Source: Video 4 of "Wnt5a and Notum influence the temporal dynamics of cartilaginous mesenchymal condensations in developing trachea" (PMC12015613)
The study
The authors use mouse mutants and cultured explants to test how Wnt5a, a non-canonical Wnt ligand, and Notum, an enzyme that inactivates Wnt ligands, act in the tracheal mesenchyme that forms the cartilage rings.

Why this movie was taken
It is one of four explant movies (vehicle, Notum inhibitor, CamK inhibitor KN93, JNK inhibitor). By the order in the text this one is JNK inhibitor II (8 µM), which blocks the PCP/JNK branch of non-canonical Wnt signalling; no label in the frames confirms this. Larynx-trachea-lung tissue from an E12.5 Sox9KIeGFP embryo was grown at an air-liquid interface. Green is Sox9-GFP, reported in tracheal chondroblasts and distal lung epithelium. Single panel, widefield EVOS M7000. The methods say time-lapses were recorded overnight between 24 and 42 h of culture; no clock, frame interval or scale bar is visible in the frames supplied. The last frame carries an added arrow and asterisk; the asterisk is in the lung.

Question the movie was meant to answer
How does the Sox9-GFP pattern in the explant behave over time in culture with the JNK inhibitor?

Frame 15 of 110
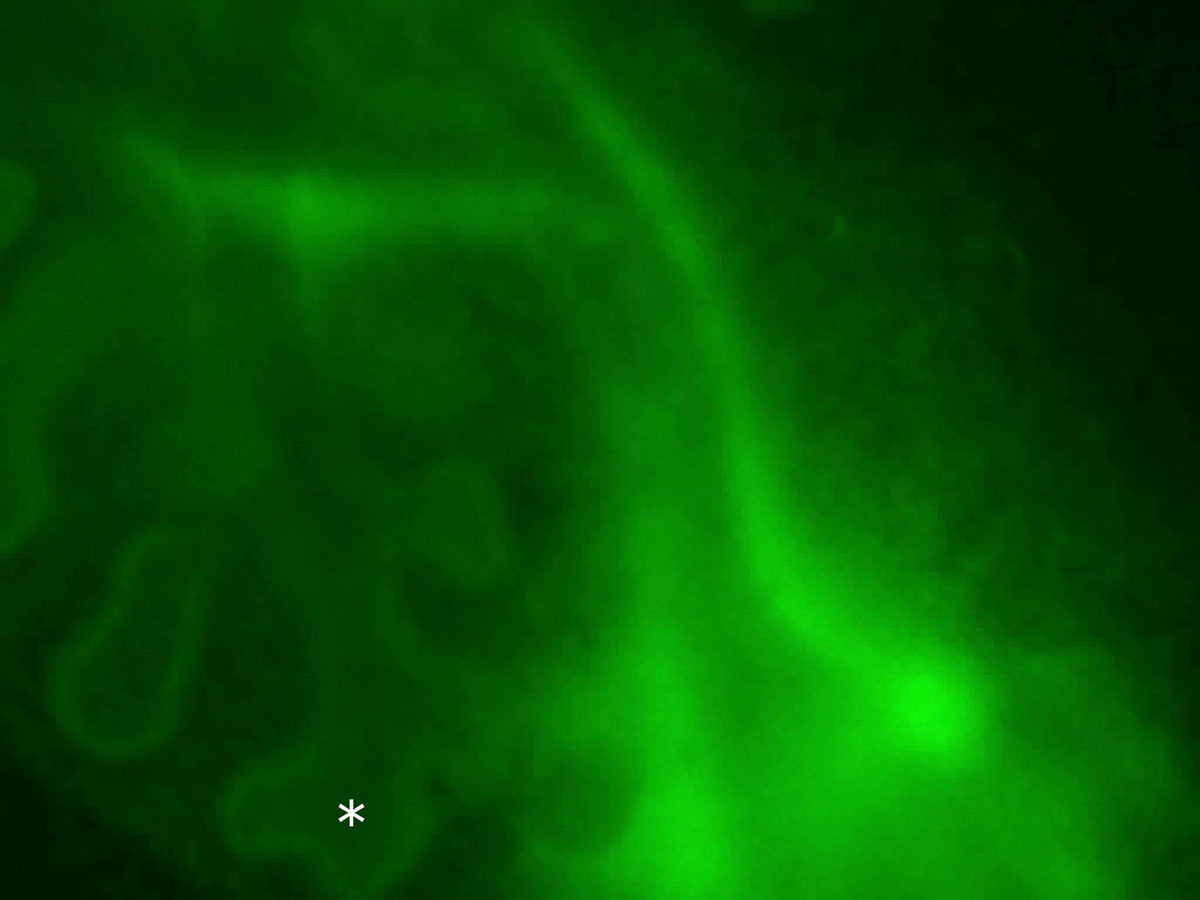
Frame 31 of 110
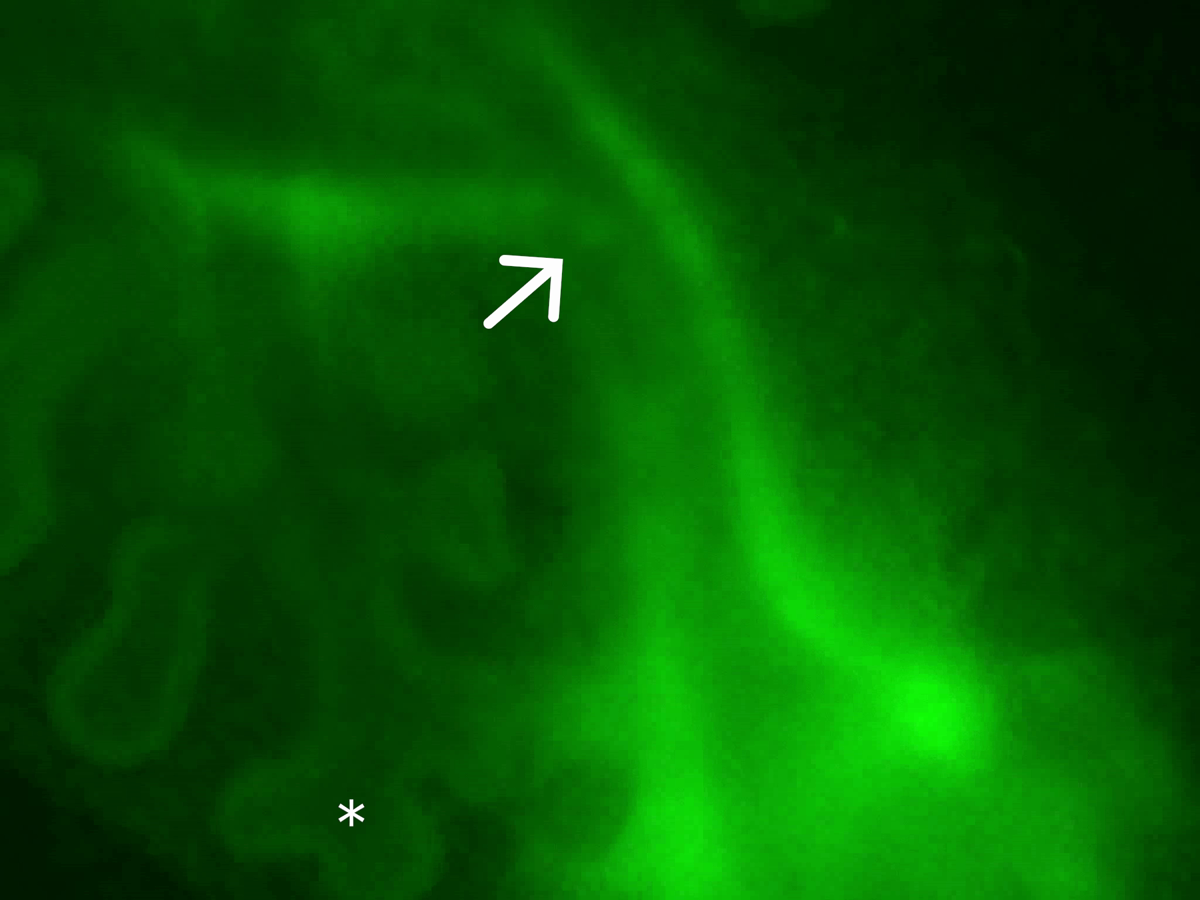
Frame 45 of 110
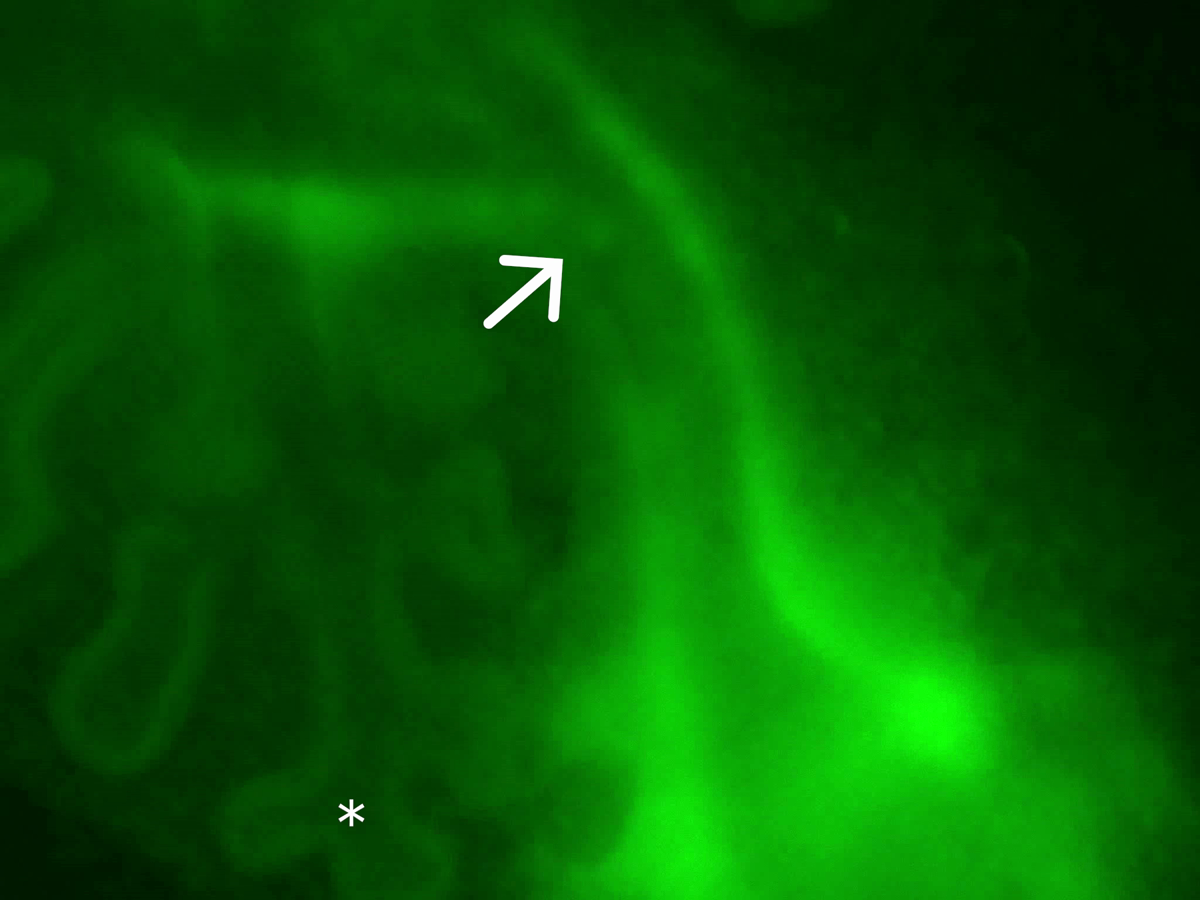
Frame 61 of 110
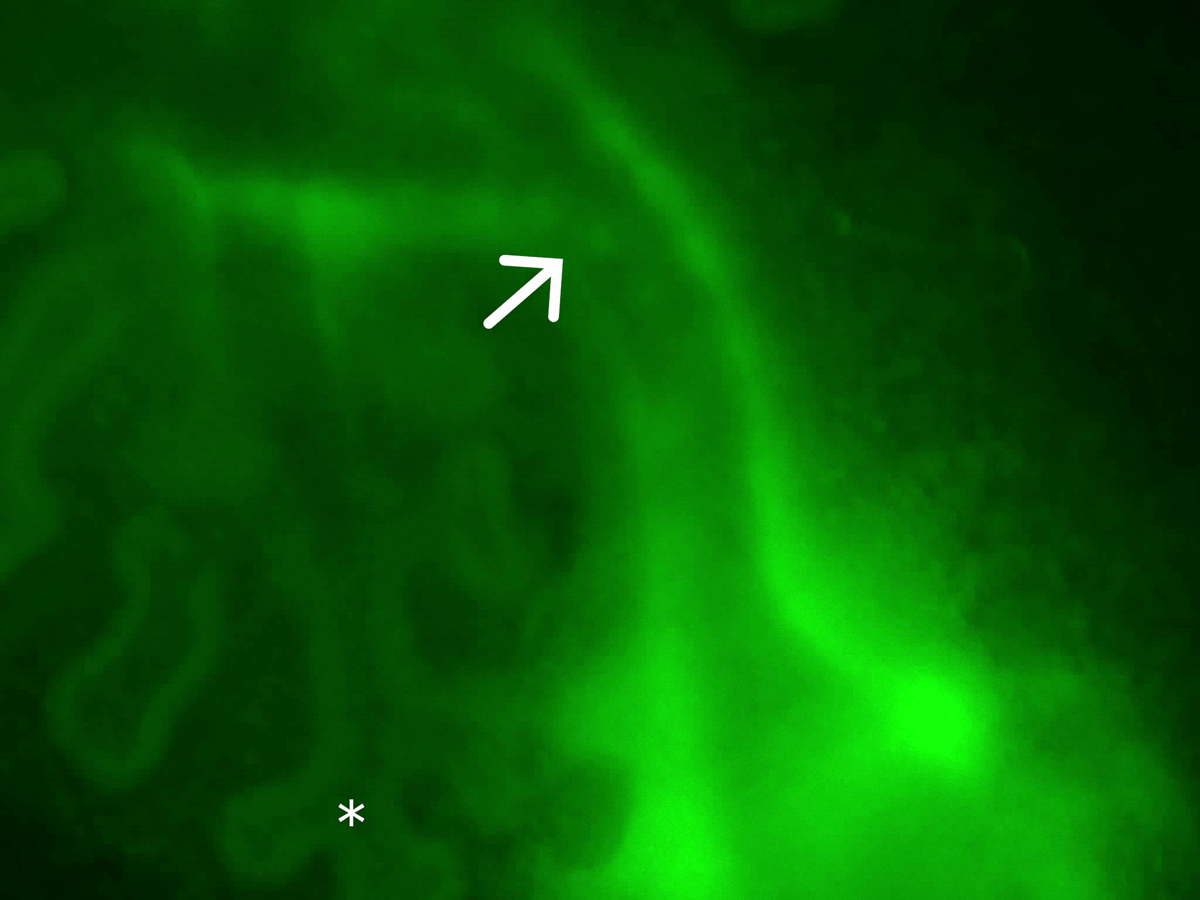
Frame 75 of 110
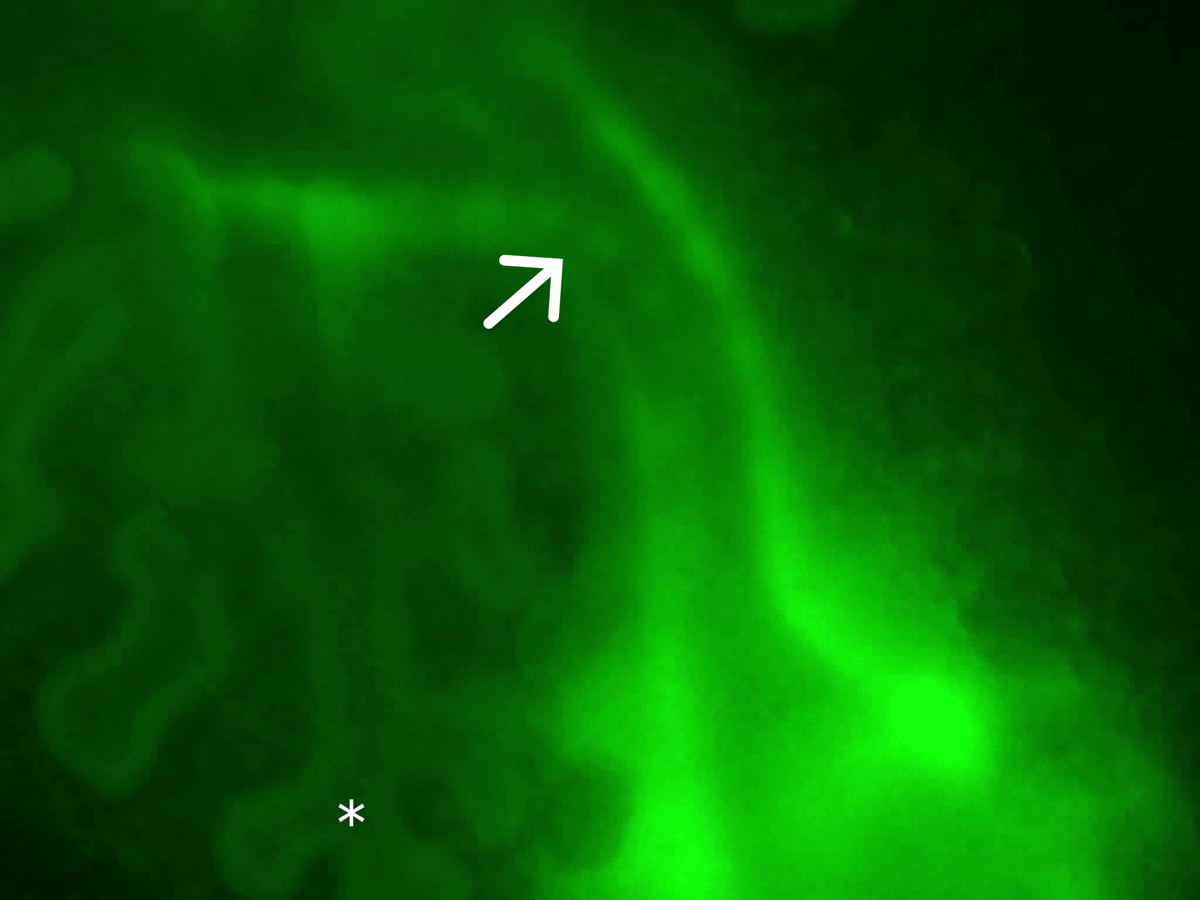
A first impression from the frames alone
Condensation starts at the bronchial end while the shaft stays smooth. Seen: the inner band by the arrow gains a row of persistent knots (one by about frame 15, three by 45, four by 61-89) and the opposite band becomes beaded, while the shaft bands stay smooth to the end. The knots keep their order as the tissue shifts, so they are not fixed shading. Inference: segmentation may begin near the carina and bronchi, or blocked JNK may release it first there. Glow and tissue thickness could instead hide shaft segments. Drug identity is assumed from text order.

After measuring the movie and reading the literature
Windpipe cartilage beads show best near the bronchi
In one mouse windpipe explant, thought to be treated with a JNK blocker, bead-like clumps of cartilage-forming cells sharpen where the windpipe meets the bronchi, as the authors already mark with an arrow, but the four movies do not show that ring formation starts at that end.

The tests that would settle the claim cannot be run here: there are no optical sections, no replicate explants and no images before the first knots. The test that could be run, onset along the band, did not support a fixed order.

Tracheal cartilage begins as a smooth band of Sox9-positive mesenchyme that breaks into clumps, the future rings. In this explant (JNK-inhibited by text order) the clumps are real. All four knots by the arrow persist, keep their order and move with the tissue; two are present in the first image and the main three end at about 11-15 grey levels. Junction beads on the opposite band also strengthen. The reader therefore dated the start too late.

The shaft contrast is partly real. Outer-shaft RMS is 1.6 against 4.1 at the junction; the inner shaft shows weak peaks. Copies of the junction pattern would have raised outer-shaft contrast in 12 of 12 positions, even with the blur the band widths imply. Half-strength or strongly blurred beads could be missed. So this outer shaft lacks equally strong, sharp beads, but may hold weaker or deeper ones. This weakens my own first explanation, that glare alone hides them.

The step from contrast to order fails. Across eight bands in four movies, the relation between position and onset changes sign with band and threshold. Within the knot row, the bronchial-side knot comes later than those by the junction. A smooth shaft with beads near the bronchi is seen in 0 of 3 other movies: vehicle beads along arms, junction and shaft side, KN93 has strong laryngeal-side beads from the first image, and the Notum-inhibitor movie is weak throughout. That last movie repeats frames, so it is a poor control. Drug identities rest on text order and the likeness to Figure 3A.

The paper already reports the event. The movie arrow and Figure 3A arrowheads sit at this junction, and DataSheet1 calls it earlier condensation. Figure 3B has no regional score, and the passages I read state no order. The supplementary figures concern sorting and in situ data. The nearest paper opened, on Sox9-EGFP mouse trachea, says condensation occurs simultaneously in the whole trachea (PMC7642454); human sections suggest centres at both ends (PMC8247355).

Verdict: genuine beading, already reported; regional difference seen in one explant; bronchial-first order and JNK-specific release untested by these data and unsupported. What remains new is a weak lead, best tested by optical sections of several explants per treatment from before 24 h.

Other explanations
1. Visibility only: the shaft is equally segmented but hidden (0.3, and it may coexist with weaker condensation). For: widefield, bright mound, strong blur or half-strength beads escape detection. Against: width and copy tests, Video1 bright beads.
2. Real junction-first condensation in explants, whatever the drug (0.15). For: junction knots are the earliest in the knot row, which then gains a knot on each side; in Video1 several early beads lie near or just above the branch point. Against: onset order unstable; Video3 laryngeal-side beads present from the first image; published simultaneous condensation.
3. Strict bronchial-end start (0.05). Against: the bronchial-side knot of the row appears later than the two beside the junction (on-threshold image 10-15 against 0 for most thresholds).
4. JNK block releases the junction first (0.04). For: only that the first image is already beaded. Against: one explant, drug inferred; vehicle beads in the same region.
5. Culture bending or flattening alters focus or condensation (0.1). Explants are bent; no depth data.
6. Noise or fixed shading for the knots (<0.02). Against: they follow tissue, keep order and grow.
These overlap and are not meant to sum to one.

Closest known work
Nearest: PMC7642454 (opened, passages): mouse trachea, Sox9-EGFP uniform along the axis at E12.5, periodic at E13.5, stronger at E14.5; Methods say condensation occurs simultaneously in the whole trachea. Same process; it speaks against a distal start; the passages returned concern trachea, not the junction or JNK inhibition.
PMC12015613 (opened, passages, source): same beads, arrowed; timing only.
PMC8247355 (opened, passages): human embryos; condensation segmented over the whole length, with cartilage nodules first at proximal and distal ends; cites an earlier craniocaudal report. Similar in having a distal centre; differs in species, stage marker and in having a proximal centre too.
PMC9094403 (opened, passages): review; cites Sox9-removal work in which later recovery gives only the most proximal nodules. That concerns when Sox9 is needed, not observed onset.
PMC4222279 (opened, passages): Sox9 mesenchyme surrounds trachea and bronchi; its loss removes rings in both, so bronchial beads are expected.
PMC6053463 (abstract only): Wnt5a-Ror2 in tracheal elongation.
Left as new: only an unproven regional difference in one explant.

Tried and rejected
Blur or glare as the sole cause of the smooth outer shaft: my first reading, weakened by the width and copy tests. Gaussian-bead injection was less decisive than copying the real pattern: sharp beads of amplitude 8 gave RMS only 2.0, and blurred ones (sigma 14 px or more) were lost.
A wave from junction to lung: a first onset table looked ordered in several bands, but did not survive changes of threshold; rejected as unproven.
Fixed shading or noise for the knots: rejected. Saturation of the sampled shaft core: none measured. Inner-shaft values of 13-21 in a check came from the drawn arrow and were discarded. Video2 has only about 20 distinct images and its end repeats, so its flatness is weak as a negative control.
Could not be run: optical sections, replicate explants, earlier time points, drug identity.

